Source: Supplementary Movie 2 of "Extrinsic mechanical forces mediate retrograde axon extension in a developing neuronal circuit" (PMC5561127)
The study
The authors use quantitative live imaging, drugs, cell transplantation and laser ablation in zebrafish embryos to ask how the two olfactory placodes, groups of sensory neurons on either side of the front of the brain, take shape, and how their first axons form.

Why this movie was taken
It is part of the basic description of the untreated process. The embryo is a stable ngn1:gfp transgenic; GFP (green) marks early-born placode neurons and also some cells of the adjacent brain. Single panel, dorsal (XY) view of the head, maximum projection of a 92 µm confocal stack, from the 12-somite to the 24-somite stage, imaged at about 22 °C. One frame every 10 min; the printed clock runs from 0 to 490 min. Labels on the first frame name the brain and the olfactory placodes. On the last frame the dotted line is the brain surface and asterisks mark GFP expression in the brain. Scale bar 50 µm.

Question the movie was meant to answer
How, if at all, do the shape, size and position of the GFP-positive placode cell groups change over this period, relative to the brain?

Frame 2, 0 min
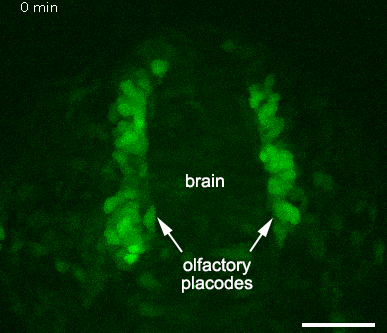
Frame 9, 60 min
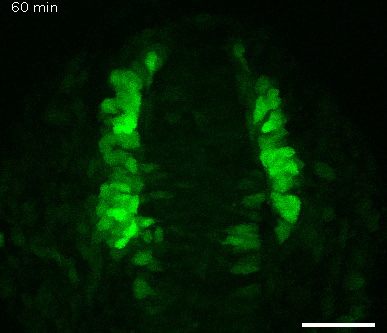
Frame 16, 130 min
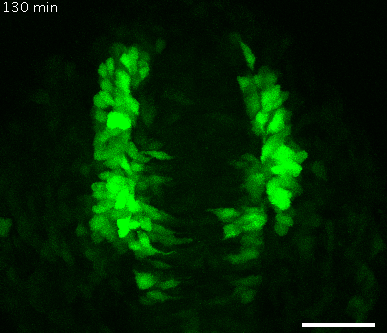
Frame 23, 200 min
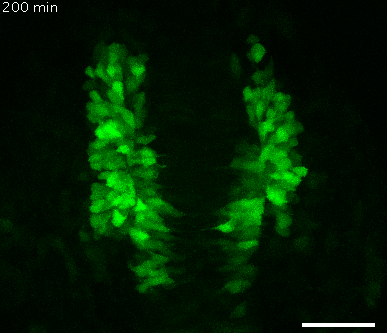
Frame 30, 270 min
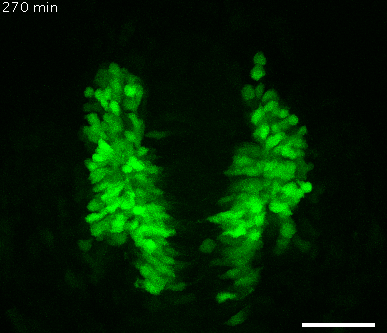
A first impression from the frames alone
The two ends of each placode converge at different times: rear cells move forward first, front cells turn backward later. Rear placode cells move forward during roughly the first two to three hours while front cells barely shift. From about 150 min the front cells reverse and slide backward at up to about 0.2 µm/min while the rear stays nearly still. Established work describes convergence from both ends, but the sequential timing and the reversal of front cells suggest two separately triggered mechanisms. The early rear movement runs alongside forward movement of GFP-positive brain cells. The later front movement runs against or past nearby brain cells, so the first could be partly passive and the second active or driven by another tissue. While GFP-positive cells are added at the front, the outline hides the first phase.

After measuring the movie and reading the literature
Placode ends move differently; front's late start shaky
In two untreated fish embryos the rear of each forming nose patch moved forward early together with nearby brain, but a sharp late backward start of the front was clear in only one patch of one embryo and is partly shared by surrounding tissue.

The tests that would settle cause (3D tracks of several tissues, a drift reference, inhibition of rear cells alone) could not be run; what follows is movement, not mechanism.

Each olfactory placode begins as a strip beside the brain and shortens into a ball as its ends approach. The first reader proposed that the rear moves first, the front reverses at about 150 min, and that two mechanisms are triggered separately.

In the camera frame the pattern is partly there. On the left, the rear moves forward at 0.14 µm/min and has almost stopped by 150 min; the front creeps forward, then slides back at 0.15-0.23 µm/min. On the right the front never moves forward first; it moves back early, pauses, then moves back again, and the rear signal is weak by blob tracking.

The sharp turn near 165 min deserves caution. It falls within a frame or two of an acquisition or display change, and brain, midline and left flank change velocity in the same direction around or soon after. Head tilt is plausible, though it cannot explain everything, because the front moves much faster than rear and brain. Relative to brain the front moves back from the start on both sides; the right placode shortens from the start (94.6 to 71.8 µm by 160 min), the left mainly later.

A clear late front onset occurs in 1 of 4 untreated placodes. Movie 6 right and Movie 3's single tracked cell move back early. In its favour, the Movie 6 left front rises slightly late and the HUA front is late-weighted. The paper's mean length, over 10 embryos, falls fastest at the beginning.

What survives is the rear: early forward movement in 4 of 4 untreated placodes from 2 embryos, decaying with adjacent brain, and in Movie 6 with a nearly still anterior brain. The HUA rear does not show it (0 of 1), and in Movie 2 the rear lags the brain. In both drug panels (2 embryos) the rear still moves forward and the front fails to move back, but fronts there also drift forward and no drift reference was measured.

The paper reports the ingredients: posterior cells spared by myosin inhibitors and partial posterior correlation with brain. I found no timing of the two ends in what I opened; Figs 2, 4, 5, 9 and Supplementary Figs 5 and 7 remain unopened. Later papers read gave none. Verdict: known convergence with a front/rear asymmetry; the 150 min switch depends on embryo, side and reference frame. Passive rear transport remains a hypothesis.

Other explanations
A. True sequential start with a trigger near 150 min (about 15%). For: sharp left kink; left separation flat from 80 to 160 min (99.7->100.1); HUA front faster after 200 min (separation 161.6->155.6 at 150-200 min, then 133, px); weak late rise of Movie 6 left front. Against: right placodes of Movies 2 and 6, Movie 3 cell, and Movie 6 left shortens mostly early (84->55 µm by 200 min).
B. The reversal is chiefly head tilt, mounting change or drift (about 40% as a major contributor to the left kink; about 10% as the whole story). For: kink within 1-2 frames of the acquisition change, shared direction of change in brain, midline and left flank. Against: rigid drift cannot give front -0.2 with rear and brain near 0, nor the shortening; Movie 6 untreated has brightness steps near 160 and 250 min without a kink. Pitch rotation cannot be excluded in a 92 µm projection.
C. Outline effect from newly bright front cells (under 10% as cause). Left front edge advances about 45 px before 165 min while tracers advance about 7 µm; it hides early shortening, as the first reader said, but does not create the later motion.
D. Brain drags the whole placode (under 5%): the front moves against the brain.
(A and B overlap with the best reading, so figures need not sum to 100.)

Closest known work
Nearest: the source paper PMC5561127 (opened): two converging ends, forward brain motion, partial posterior correlation, posterior drug resistance. Left as new: only the time course of each end (early decaying rear movement; variable front timing), from 2 untreated embryos.
PMC11666240 (opened, passages): restates both-end convergence and anterior brain movement; in sly mutants anterior cells tend to move less backward and central/posterior more forward (non-significant); no timing in the passages read.
PMC10463262 (opened, passages): Cxcl12a protocol for olfactory morphogenesis; no end-specific timing found; cites Aguillon 2020 (not opened).
PMC5155537 (abstract only): directional movements assembling lens and otic placodes.
Whitlock and Westerfield 2000 and Monnot 2022 seen only as citations; prior reports of timing cannot be excluded.

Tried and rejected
Front edge position as a measure (contaminated by newly bright cells). Dim-tissue flow over 150-170 min (broken by frame 20 background). Brain subtraction as drift correction: brain genuinely moves forward, so it is only a relative frame; skin cannot be isolated in a projection. Drug identity in Movie 6 not checked panel by panel, so only 'two drug panels'. Movies starting at 18 s not opened as they miss the early phase; colcemid Movie 13 (from 12 s, two anterior tracks) not opened and would add to the front count. HUA velocities are in px, uncalibrated, one placode.

